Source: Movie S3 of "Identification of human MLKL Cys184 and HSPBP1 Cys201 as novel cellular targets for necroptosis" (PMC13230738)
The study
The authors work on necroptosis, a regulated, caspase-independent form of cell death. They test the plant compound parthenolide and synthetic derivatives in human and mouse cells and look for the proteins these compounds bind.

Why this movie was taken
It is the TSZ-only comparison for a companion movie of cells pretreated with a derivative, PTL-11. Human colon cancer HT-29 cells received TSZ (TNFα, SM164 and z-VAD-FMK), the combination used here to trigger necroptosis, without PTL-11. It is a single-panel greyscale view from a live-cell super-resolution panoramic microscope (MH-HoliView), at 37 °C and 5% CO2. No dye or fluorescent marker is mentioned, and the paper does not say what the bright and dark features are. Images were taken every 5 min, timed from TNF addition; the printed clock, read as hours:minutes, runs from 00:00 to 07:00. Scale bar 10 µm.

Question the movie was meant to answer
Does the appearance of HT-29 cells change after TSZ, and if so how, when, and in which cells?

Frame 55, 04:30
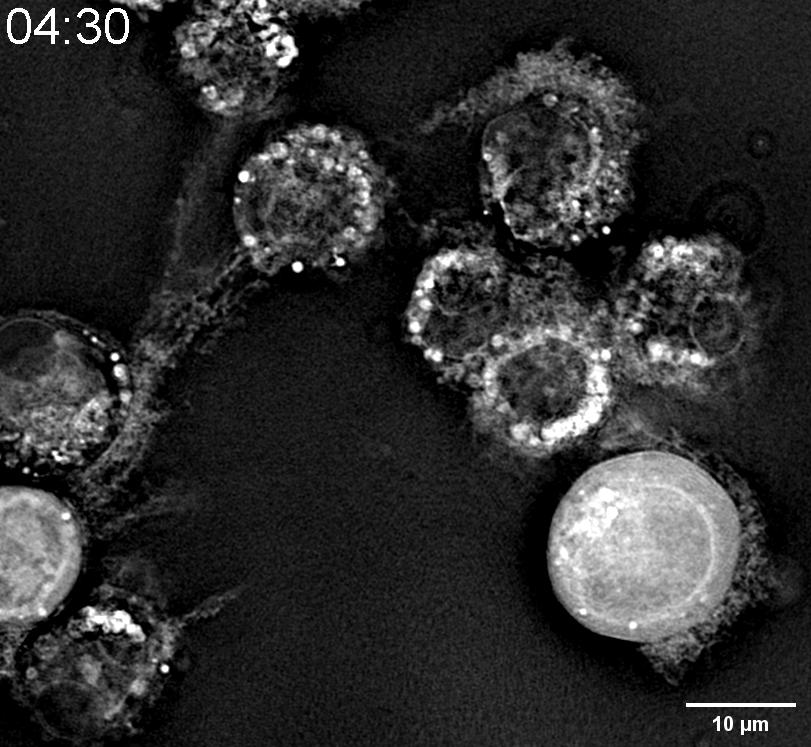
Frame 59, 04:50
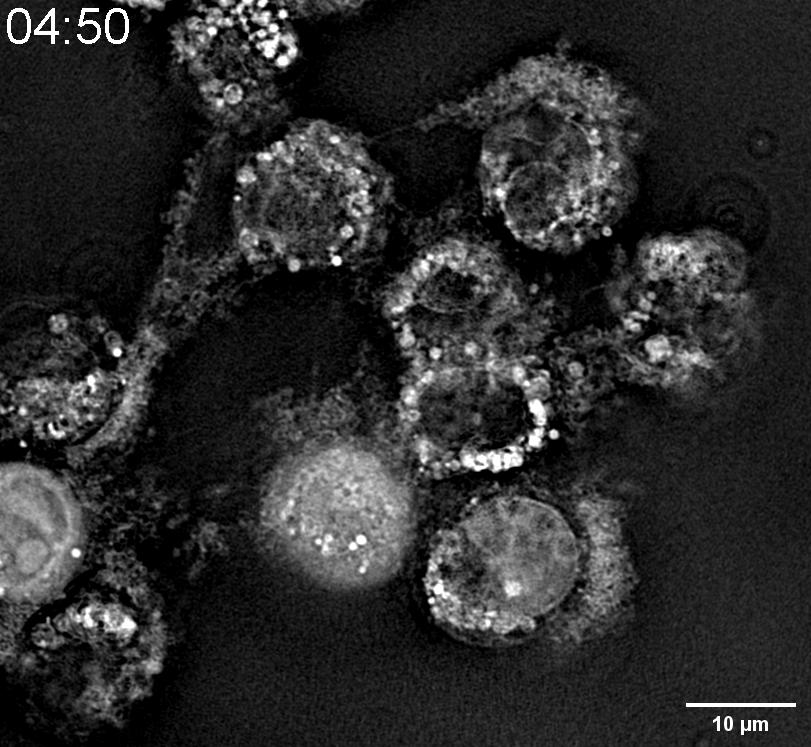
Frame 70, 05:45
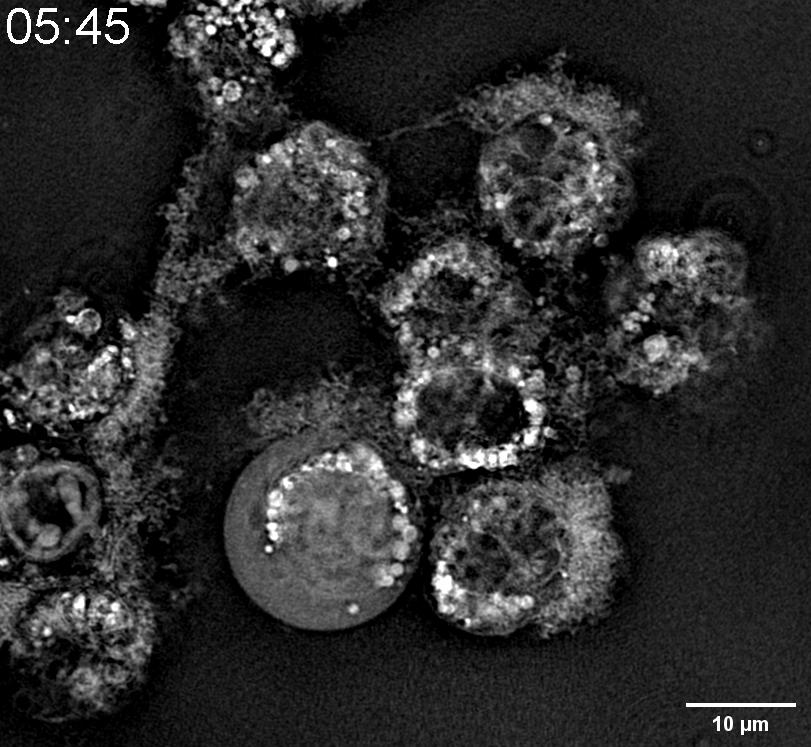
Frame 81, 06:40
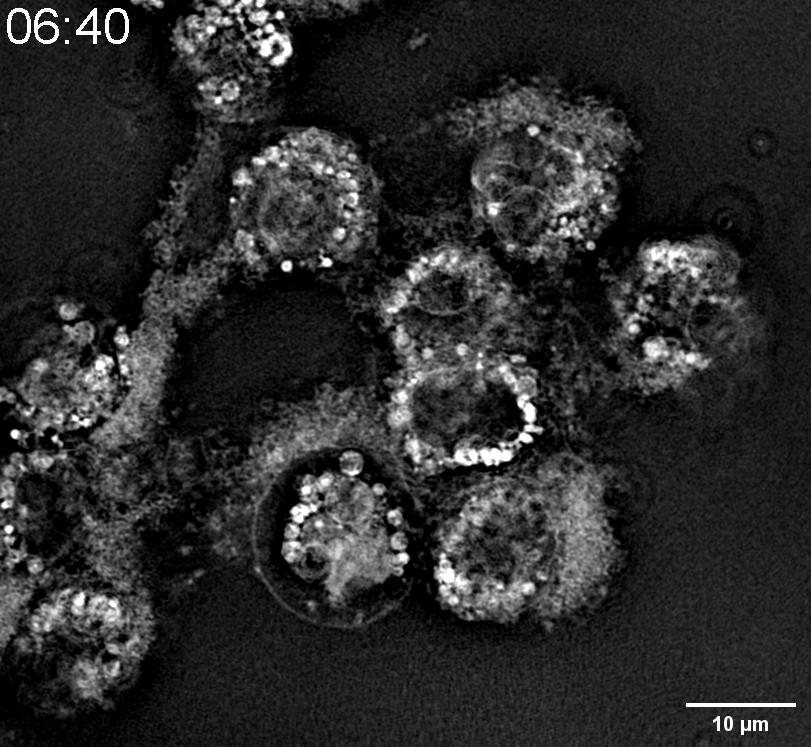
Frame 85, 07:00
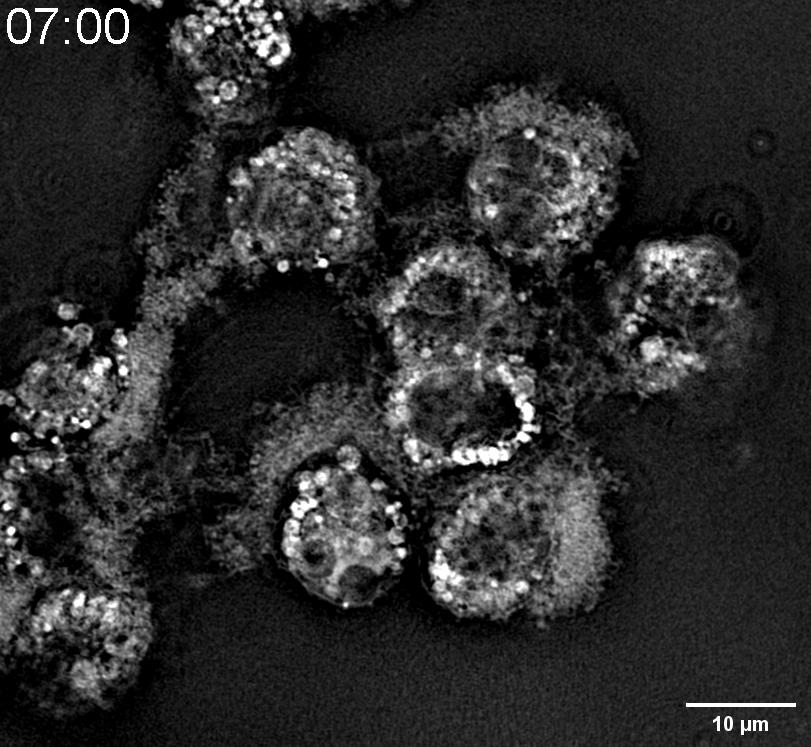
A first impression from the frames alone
Nucleus and organelles collapse into an off-centre ball while the cell around them keeps swelling. The whole cell widens from about 15 µm (05:00) to just over 19 µm (06:10), while the nucleus-organelle complex shrinks and detaches to one side, mainly 05:45-06:05. This happens before the rim loses most of its contrast by 06:30. Simple water entry should swell the nucleus too, so the opposite volume changes need another step. Possible causes are nuclear content leaking into the cytosol, failure of the links holding organelles to the cortex, or calcium- or ATP-loss-driven contraction of a perinuclear cage. No other cell here shows this so clearly. The collapse is seen; every mechanism is inference.

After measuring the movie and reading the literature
Cell's insides shrink while the cell swells
In one of seven dying colon cancer cells examined closely, the nucleus and surrounding organelles first swelled with the cell, then drew together into a smaller off-centre mass while the cell kept ballooning for about another half hour before it burst; the cause is untested.

What cannot be settled comes first. No 3D stack, nuclear marker or calibrated leak signal exists for this movie, so neither true nuclear volume nor the moment of first leakage can be tested. What is seen is one cell, 1 of 7 dying cells viewed closely in two TSZ movies.

In that cell the first reader's observation holds, with a correction. The nucleus and its organelle belt are not shrinking at first: from 05:00 to 05:45 they swell with the cell, from about 11.9 to 12.9 µm. After about 05:55 they reverse, reaching 10.4 x 12.0 µm by 06:25. Most of the change is in width (-19%); height falls only 7%. The mass ends about 3 µm off centre. Meanwhile the cell grows from 18.3 µm at 05:45 to 20.0 µm at 06:25, then loses its contents abruptly at 06:30. Background and a neighbouring corpse are steady, so this is not a display effect.

Real contraction is favoured, modestly, over a turn of the complex: two borders move in while the opposite one stays, and the interior turns coarse. The centre also brightens as the rim dims, but that box is fixed in space and moving organelles could brighten it. The nuclear outline is lost for three frames, so 'the complex contracts' is the claim and 'the nucleus shrinks' is inference.

The leak test conflicts with itself. Rim contrast times whole-cell volume is flat to 05:50 and then falls, starting as the collapse starts; using cytosol volume alone it does not fall. Leak before 05:45 has no support; a small leak beginning with the collapse remains a strong rival cause.

The comparison cells count against a general rule. In the upper-right and lower-right cells and the last S1 cell, the coarse post-death look arrives in the same five-minute step as cytosol loss. In the left-edge cell the nucleus crumples after its cytosol has faded. Ballooning cell B dims centrally and bursts without compacting. The protected movies show no ballooning in sampled frames.

The paper's passages read and Fig. 1E do not report the event. The Fig. S5A legend puts 'the instant of cell rupture' at 06:00, but the panel was not viewable. The nearest opened paper describes necroptotic swelling and explosive rupture, not this order. This is a clear but single case; the cause is untested.

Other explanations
1. Partial membrane leak from about 05:55 drives the collapse, full rupture following at 06:30: about 40%, compatible with the contraction being real. For: the contrast step 53 to 43 coincides with onset; whole-cell product falls; the left-edge cell's nucleus crumples after its cytosol has faded. Against: the cell still swells for 30 min, and the cytosol-only product does not fall.
2. Roll, tilt or focal shift of an unchanged complex: about 25% as main cause. For: one section; the mass moves off-centre; mostly width changes; granules rearrange between f71 and f74. Against: two borders move in together, texture changes, and the cell edge stays sharp.
3. Only the organelle belt closes in and the nucleus keeps its volume: about 20%. Not excluded, because the nucleus could not be traced; a lower envelope arc is visible at f65-66 and f74-76 but was not measured.
4. Display scaling, drift or splice: under 3%.

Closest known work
Nearest opened: PMC5752838 (review): necroptosis shows organelle swelling and explosion-like rupture, attributed to cation influx through MLKL. Same: swelling then burst. Left as new: in one cell, contraction of the nucleus-organelle complex during swelling, not mentioned in the passages read.
PMC10657445 (opened): NINJ1 controls membrane permeabilisation in several necroses, not in necroptosis there; no nuclear size result in the passages read.
PMC9410708 (opened): yeast nuclear size follows osmotic balance; nuclei swell in hypo-osmotic shift. Same physics for the early parallel swelling; not cell death.
Not opened, abstracts only: PMC10850064, PMC12356907 (nuclear volume/density); PMC7305196 (MLKL timing); PMC11393741 (oncosis with swelling and chromatin aggregation), the general known kind.
Nuclear rounding before lysis in pyroptosis is a memory lead, not checked.

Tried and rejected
Edge fits in checks drifted and were discarded; f79-85 fits of a check are not used for size. Hull area is confounded by low envelope contrast at f68-71. Tracing the nucleus alone failed at f71-73. The leak test gave conflicting answers by volume definition. Seeking the same event before rupture in six other cells failed; cell B's centre dims from 120 to 85 with no rebound. Display gain drift tested and rejected.

